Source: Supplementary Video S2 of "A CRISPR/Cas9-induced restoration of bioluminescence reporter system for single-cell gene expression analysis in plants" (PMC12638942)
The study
The authors put a firefly luciferase gene, LUC40Ins26bp, into the Arabidopsis genome under the constitutive CaMV35S promoter. A 26-bp insertion after codon 40 adds a stop codon and frameshift, intended to inactivate the enzyme. The insertion holds an sgRNA target, so small insertions or deletions made after Cas9 cutting could in principle put the gene back in frame. DNA is shot into leaf cells on gold particles.

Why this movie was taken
It shows control treatments. Detached leaves of transgenic line #28-3 float on luciferin medium in constant darkness. Left: nonsense-CRISPR/Cas9 constructs (Cas9 plus a non-targeting sgRNA construct). Middle: the targeting sgRNA construct only. Right: the Cas9 construct only. Each panel opens with a bright-field image; later frames show bioluminescence in grey (brighter means more light), display range 1920–2200. Images were taken hourly, 150 s exposure; printed numbers are hours after transfection, to 183 h. Scale bars 10 mm.

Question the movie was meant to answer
Does light emission appear in these leaves under each control treatment, and if so where, when and for how long?

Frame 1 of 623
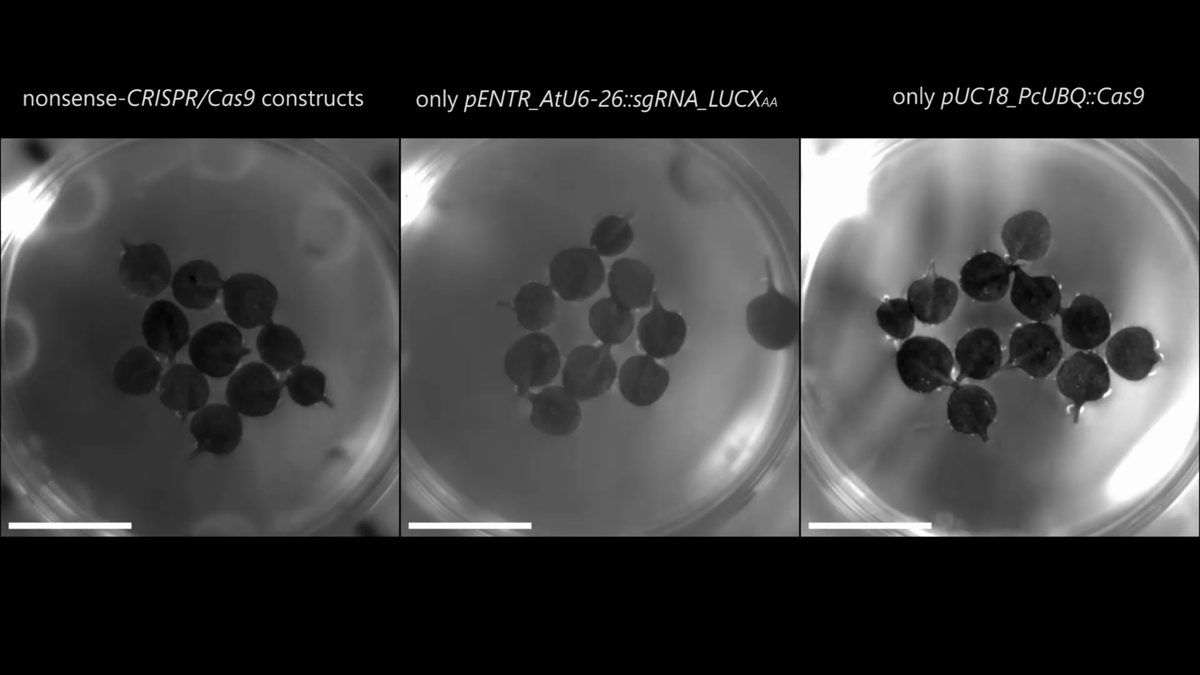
These detached Arabidopsis leaves carry a broken firefly luciferase gene in their nuclear genomes. The 35S promoter should drive its transcription in most cells, but the 26-bp insertion introduces a stop and shifts the reading frame just after codon 40, so ribosomes should make only a short, inactive fragment. An intact enzyme would oxidise luciferin taken up from the medium, using the cell's ATP and oxygen, and release light. To regain it, a cell needs Cas9 and a matching sgRNA together: Cas9 cuts the insertion, and error-prone end joining occasionally leaves an indel that restores the frame and removes the stop.

Each control withholds part of that pair: a guide that matches the target, the nuclease, or the guide altogether. Gold particles typically transfect only scattered cells, mostly epidermal, so a restored gene would probably appear as isolated points of light. Any light here would instead suggest leaky translation, spontaneous mutation or another background source.

At the start, the leaves lie as separate, mostly rounded blades, many with petiole stubs, and look intact without obvious collapse. This bright-field view shows tissue that absorbs light, presumably largely through chlorophyll; it cannot reveal which cells received DNA or whether luciferase is active.

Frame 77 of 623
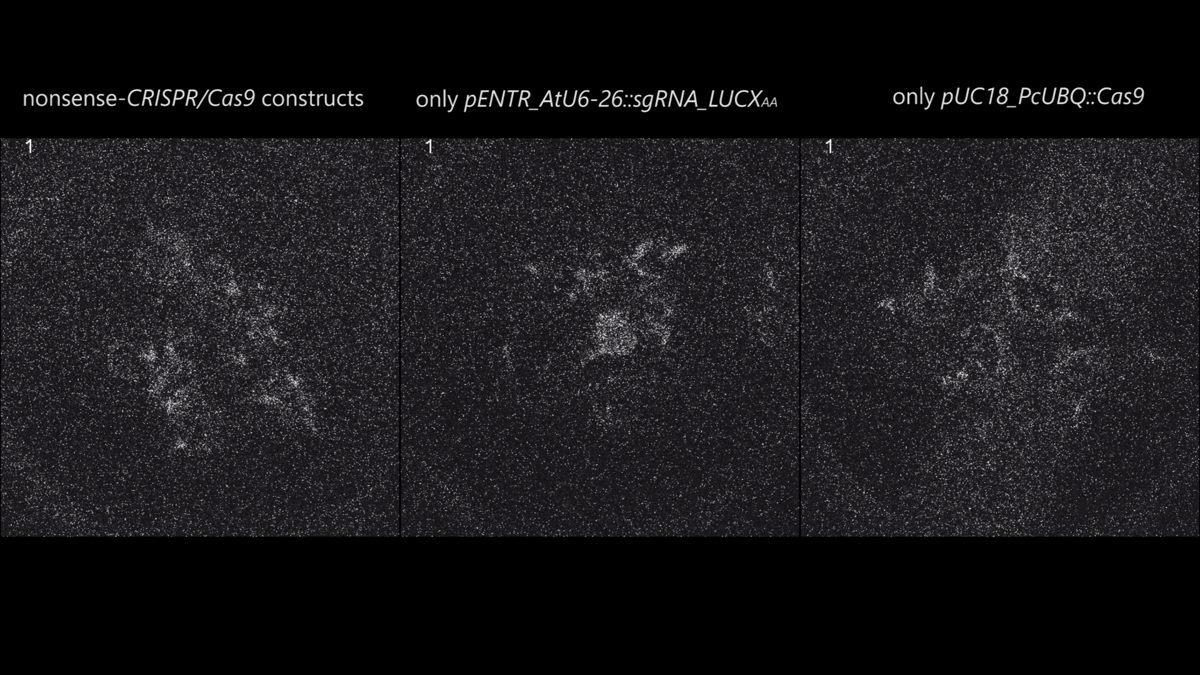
One hour after bombardment, leaves under all three controls give off weak, diffuse light, probably not from edited cells. None has a matching Cas9–guide pair, and an hour leaves little time to express the nuclease, cut, repair and build up luciferase. Instead of lone bright points, the glow comes in patches along some blades, margins and petioles, and one leaf near the centre of the guide-only group glows over much of its area.

A likely source is chlorophyll's delayed fluorescence: after illumination, charge pairs in photosystem II recombine and re-excite chlorophyll, and this fades in darkness. Wounded tissue could add faint light through lipid oxidation, and slight readthrough of the broken gene cannot be excluded. Fading over the next hours would favour the first two; persistence would favour leaky luciferase. The narrow display range exaggerates this weak signal, and the broad haze in the Cas9-only dish extends beyond the leaves, so it is probably background.

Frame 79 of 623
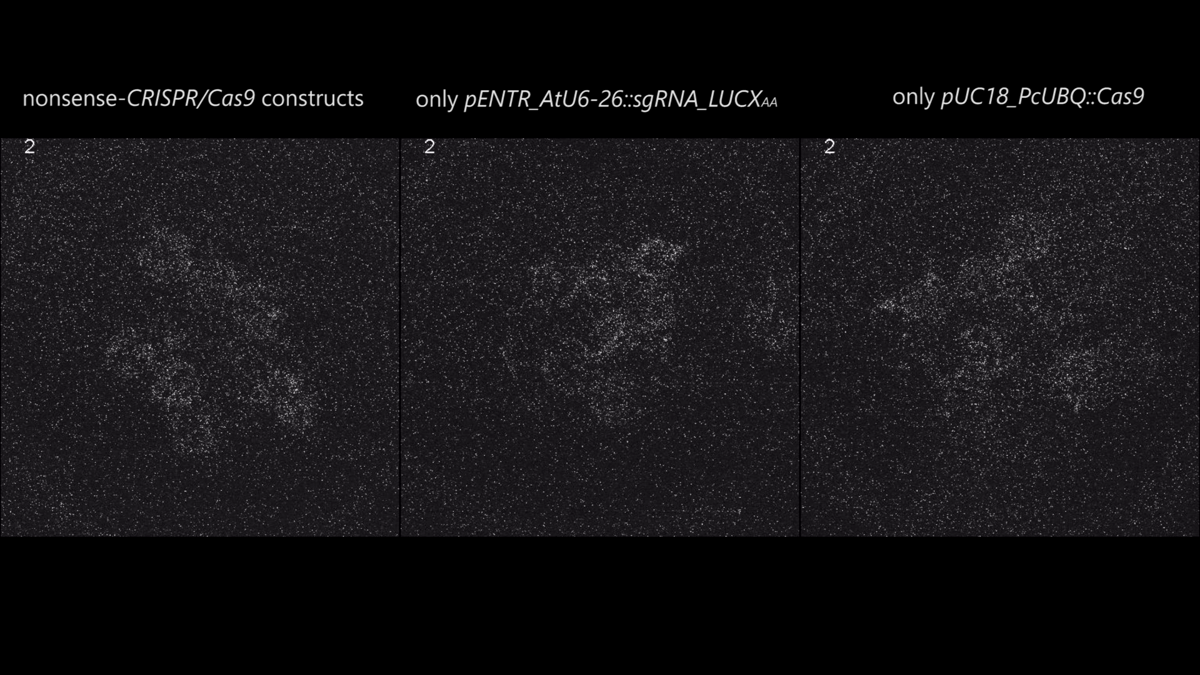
Under all three controls, the leaves now glow more evenly across whole blades, while the strongest local patches have faded. In the guide-only dish the bright central leaf has lost most of its lead over its neighbours, and in the other two dishes broad, leaf-shaped areas replace many of the patches along margins and petioles. A short-lived source is probably dying away, consistent with delayed fluorescence or wound-related oxidation. The haze around the Cas9-only leaves has also largely cleared, so part of the apparent spread there may be better contrast.

The blade-wide light needs another explanation if it lasts: in Spathiphyllum leaves the afterglow of illumination took about two hours of darkness to level off, although a weak basal emission remained (PMC6002245). Luciferin could be soaking into the tissue and feeding traces of leaky luciferase made throughout the leaf, or luciferin may be oxidising without the enzyme. Two hourly exposures this noisy cannot separate these. No cell stands out as a steady point, so nothing here suggests a repaired gene.

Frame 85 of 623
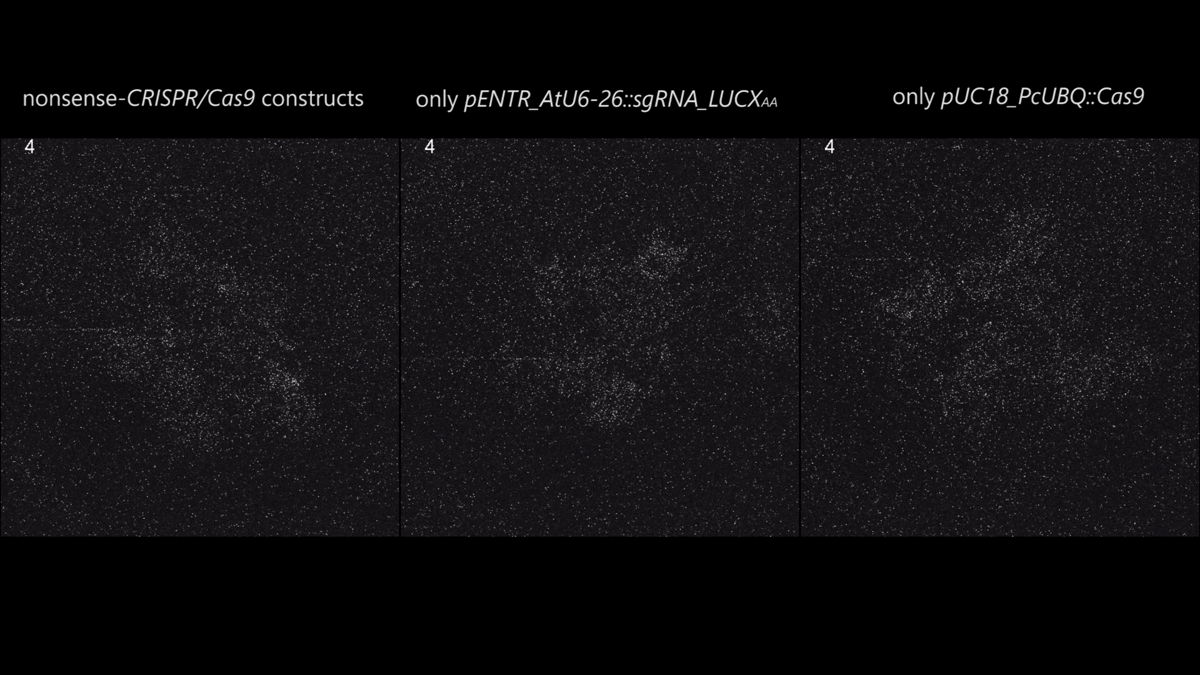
The leaves are losing their weak glow without going dark, so at least one light source runs down over hours. Between 2 and 4 h, several blades in the nonsense-guide dish lose about half their light but stay above background, while one at the side of the group hardly changes. The central leaf of the guide-only dish falls furthest, to about a third, and no longer outshines its neighbours. The Cas9-only leaves together lose only about a fifth.

This decline is slower than the post-illumination decay measured in Spathiphyllum, where wound light was still raised after four hours (PMC6002245). Fading wound-related oxidation therefore fits somewhat better, although a whole blade dimming does not look like a local wound. The fall also weakens the idea that light is limited by luciferin still soaking in, which should make leaves brighten. Leaky luciferase remains possible if enzyme stored before luciferin arrived is being used up, leaving only the output of new synthesis.

One leaf in the nonsense-guide dish keeps a brighter patch in all three hours. It is diffuse, and its cells received no matching guide, so local damage or uneven leakage is likelier than repair.

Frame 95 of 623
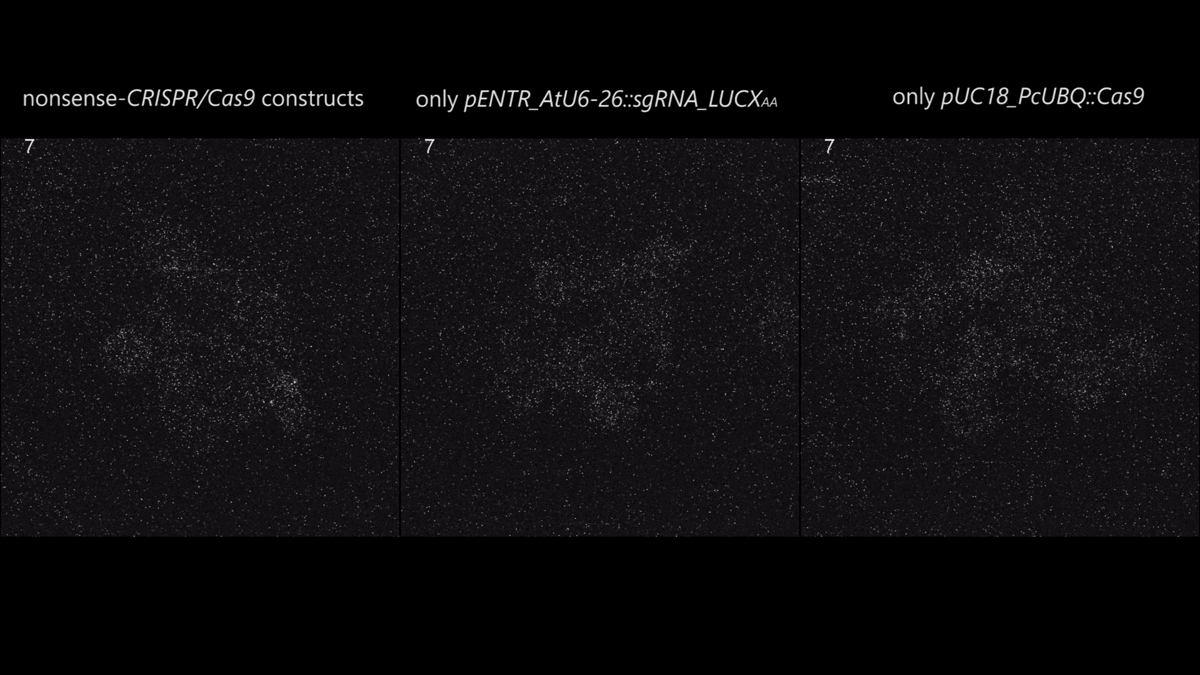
One spot in the nonsense-guide dish now emits light on its own, at the edge of the leaf that kept the brighter patch. It stands out from the noise at 5 h, stays in place at 6 h and is dimmer at 7 h, so it is unlikely to be a single stray hit on the camera, though a flickering pixel remains possible. My earlier reading of that leaf as only diffusely bright therefore needs qualifying.

A single luminous cell is the pattern expected from restored luciferase, but these cells received no matching guide. A spontaneous frame-restoring mutation, off-target cutting or stray targeting DNA could explain it, as could local oxidation at a wound. A repaired gene should keep making enzyme while its cell lives, so continued fading would favour damage or a dying cell.

Elsewhere, the leaves keep their faint blade-wide glow, including without Cas9, so this slow component does not depend on cutting. The guide-only and Cas9-only leaves show no comparable steady point.

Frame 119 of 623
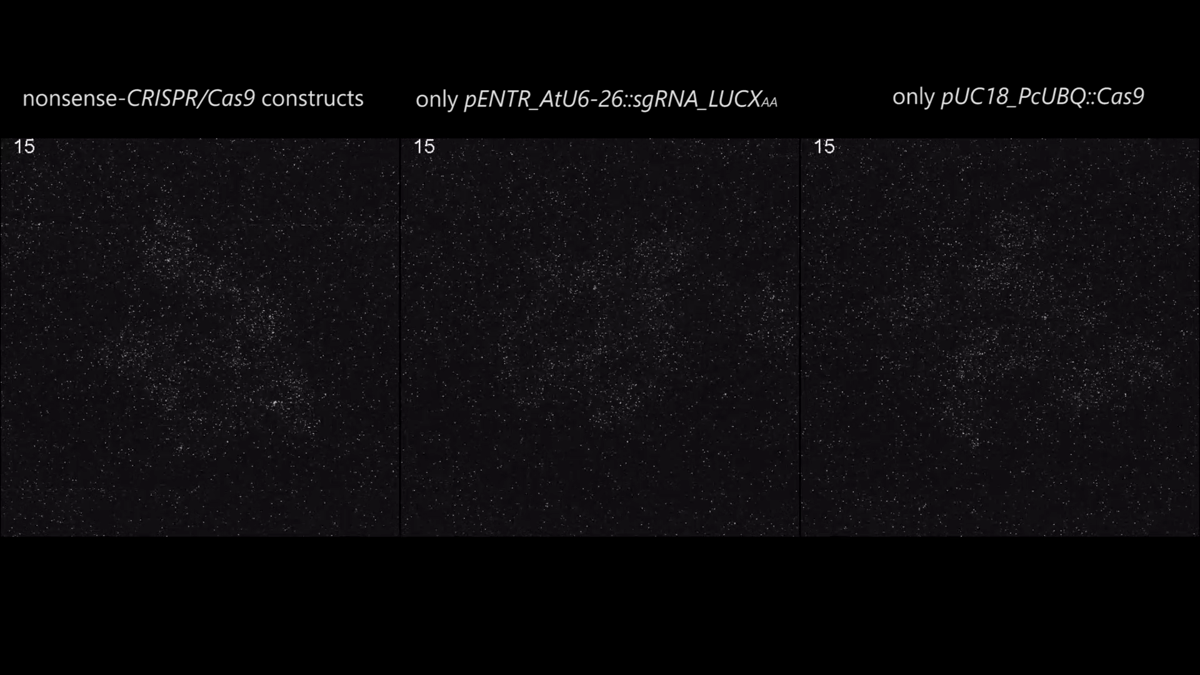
Three sites in the nonsense-guide dish are now making light independently. The second, at the edge of another leaf, is faint at 8 h, clear from 9 to 12 h and weaker by 13–15 h. The first stays in place and bright from 8 to 15 h, so its dimming at 7 h was not a lasting decline. A third emerges at 12 h inside the blade of the leaf at the far end of the group and strengthens to 15 h. None is a faulty camera pixel, because those recur at the same place in all three dishes.

The guide-only dish has one weaker point of its own, at the edge of a blade from 8 to 15 h. Those cells received no Cas9, so targeted cutting cannot explain it. Hours-long light at single sites fits enzyme accumulating in a few cells, perhaps from stray intact-luciferase DNA or rare frame restoration, better than a brief wound burst.

The Cas9-only leaves show no lasting point. Blade-wide glow weakens slightly further under all three controls, as a running-down background source should.

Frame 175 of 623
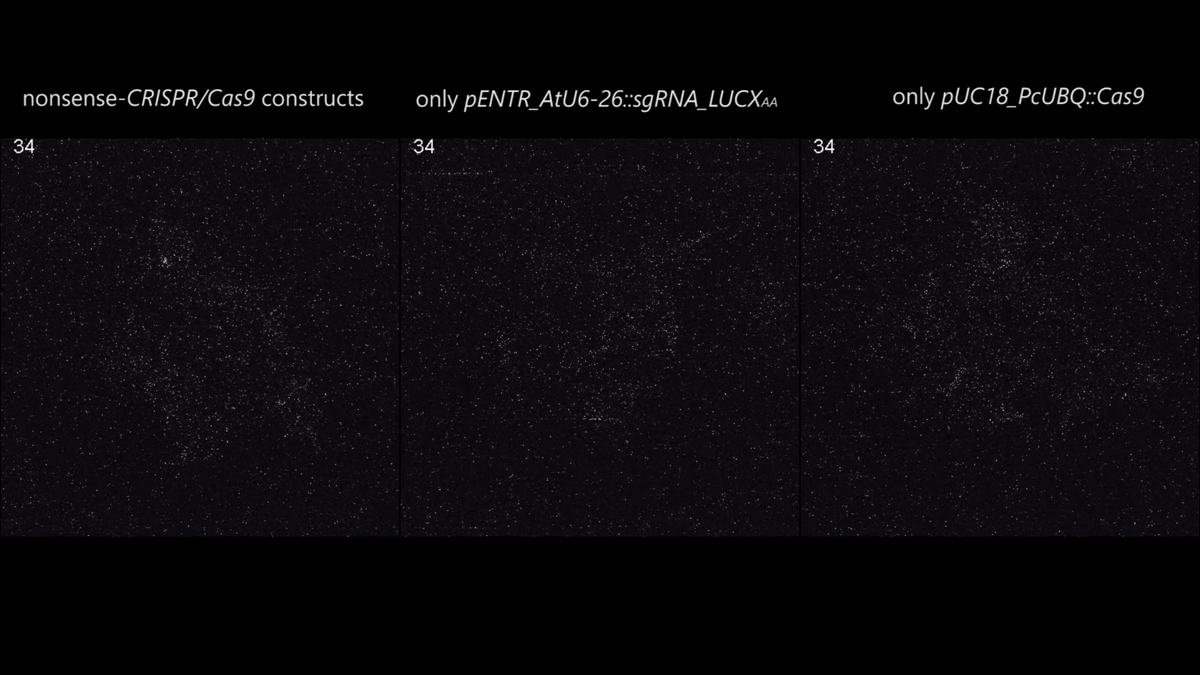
In the nonsense-guide dish, the same three sites keep making light on separate schedules. The point that led at 15 h declines through the day and is only faint by 34 h. The blade point in the leaf at the far end keeps strengthening and becomes the brightest. The edge point in a leaf between them dims at 16–19 h, recovers from about 22 to 30 h and is weak and intermittent by 34 h.

Luciferin comes from the shared medium, so these differences probably arise locally, through enzyme synthesis, ATP supply or cell survival. A rise and fall within a day would fit transient expression from stray DNA, while the steady blade point favours continuing luciferase production. Neither shows matched-guide editing, which was withheld.

The guide-only point is lost by about 19 h, and Cas9-only leaves still show no lasting point. In every dish the diffuse glow thins over the blades and now outlines petioles and some midribs. These hold vascular tissue, a cut end and probably less chlorophyll, so luciferin entry, wound oxidation or lower self-absorption could brighten them. Persistence to 34 h makes early wound oxidation alone a poor explanation.

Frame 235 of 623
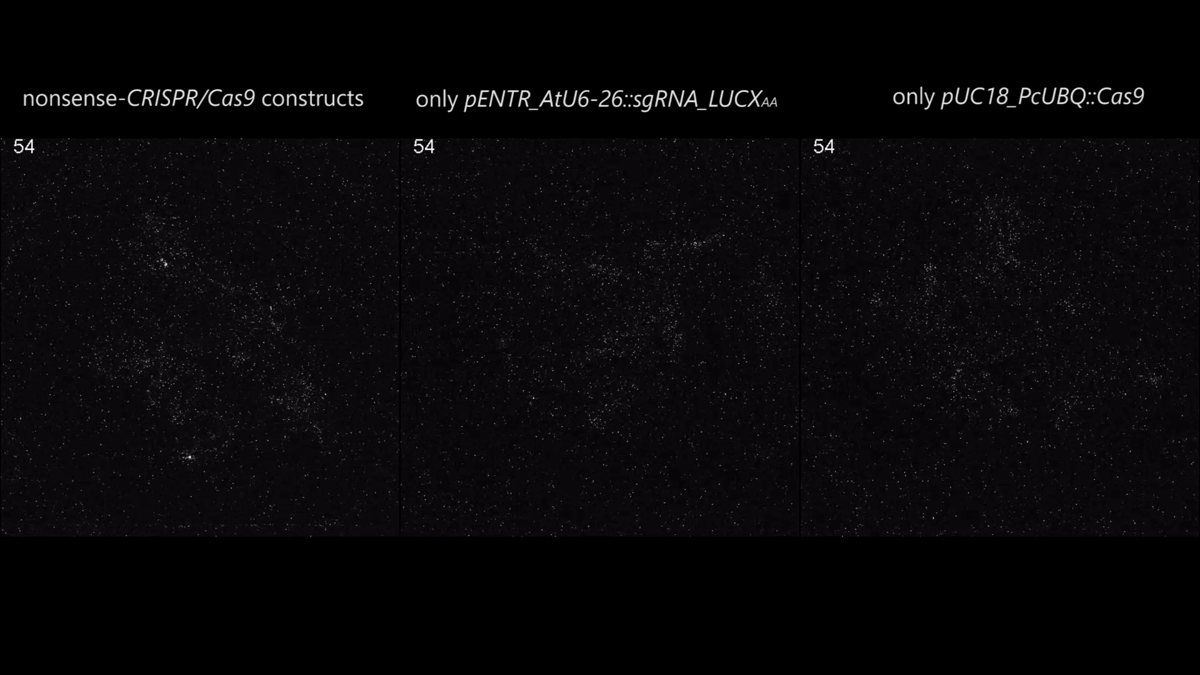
In the nonsense-guide dish, luciferase is probably still being made at a few sites, and one new site switches on a day and a half after bombardment. It lies where blade meets petiole in the leaf at the opposite end of the group, appears at about 36 h and is bright from 38 to 54 h. The far leaf's blade point persists throughout. The edge point in a leaf between them, lit since 8 h, is weak from 35 to 42 h and relights in the same place at 43–54 h, so that site recovers.

Luciferase half-lives of about 3 and 10 h were used for two variants modelled in duckweed (PMC12235419), so a site lit for over a day implies continuing synthesis. Late onset fits a frame-restoring event or delayed expression better than an early wound, but the petiole base is also a place where tissue glows without a point.

Petioles are luminous under all three controls. In the Cas9-only dish one petiole end briefly brightens to a compact spot near 49–51 h, but no other control site is comparably bright and steady. Faint blade glow persists in every dish with little further decline, suggesting a slow source independent of the delivered constructs.

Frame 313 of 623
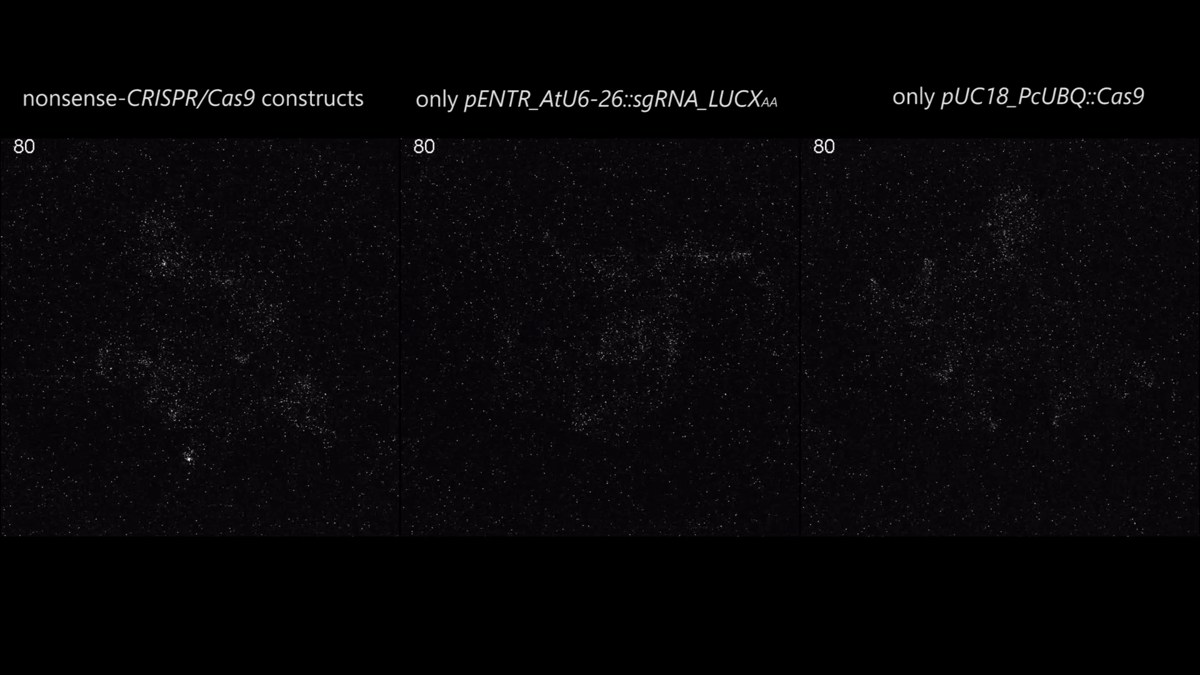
In the nonsense-guide dish, luciferase activity appears to fall and recover locally without the source cells dying. The point at the petiole base of the set-apart leaf is bright to 64 h, drops sharply at 66 h, flickers weakly to 71 h and is strong again from 72 to 80 h. The leaves have not moved and the far leaf's blade point stays bright, so the dip is local. Regaining light needs a living cell with ATP and active enzyme. In duckweed, light from a 35S-driven luciferase also varies with the cell's physiology, not only its clock (PMC12235419), so slower synthesis or a passing energy shortfall are both possible.

The leaf beside it has a softer site of light, also at its petiole base, which is present throughout and slowly strengthens. It is broader than the points and resembles the petiole glow of the other dishes, so its source may be different. The older edge point fades after about 57 h.

Under guide alone and Cas9 alone, petioles and blades remain faintly luminous without a lasting point in a blade. The guide-only luminous band lies along a petiole. Blade glow shows no clear further decline.

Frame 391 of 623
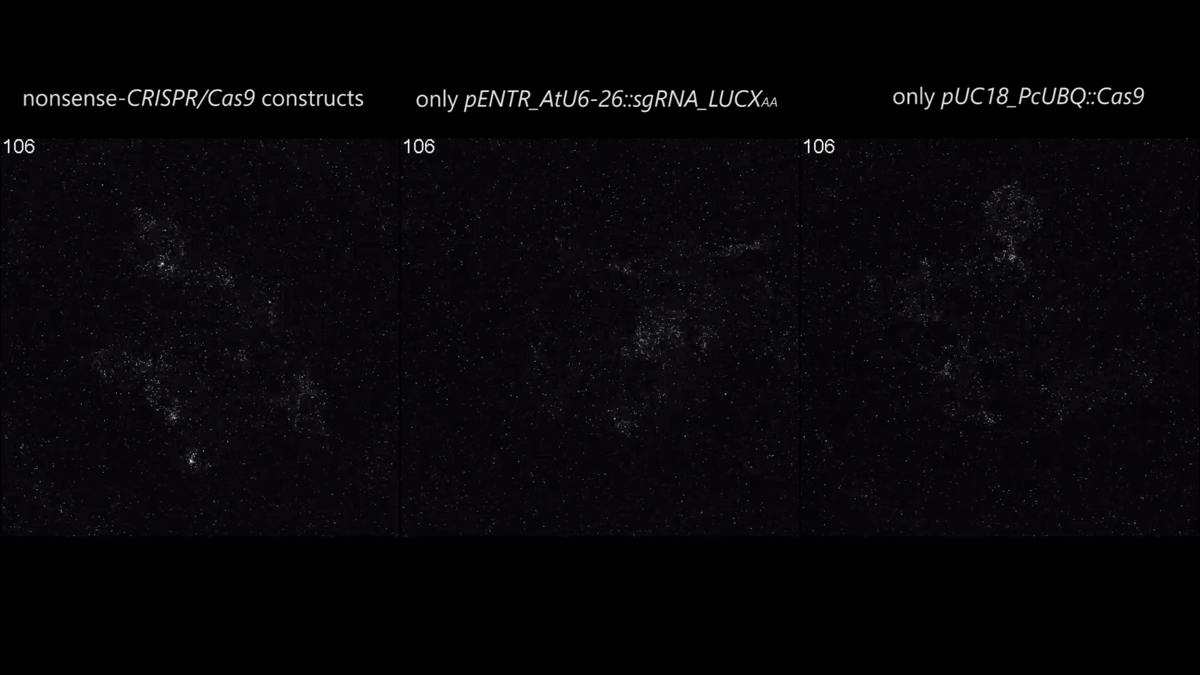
In the nonsense-guide dish, the source cells remain alive and are probably still making luciferase more than four days after bombardment. The petiole-base point of the set-apart leaf is bright to about 92 h, weak from 94 to 101 h and bright again from 103 to 106 h. This second dip and recovery strengthens the case for changing enzyme synthesis or ATP supply over cell death. The two troughs lie about 30 h apart, and the blade point at the far end stays bright through both, so a shared daily rhythm is not supported. The neighbouring leaf's petiole-base glow continues to strengthen slowly.

In the Cas9-only dish, light has built up where the palest blade meets its petiole and is clearest at 97–106 h. Uneven luciferin uptake or leaky luciferase could explain it; without a guide, targeted editing is unlikely. Under guide alone, the luminous petiole band tilts after 84 h, showing that it moves with leaf tissue.

Blade glow persists everywhere, and the central guide-only leaf brightens by more than half between 80 and 106 h. A rise this late favours a sustained source in the tissue over residual wound oxidation.

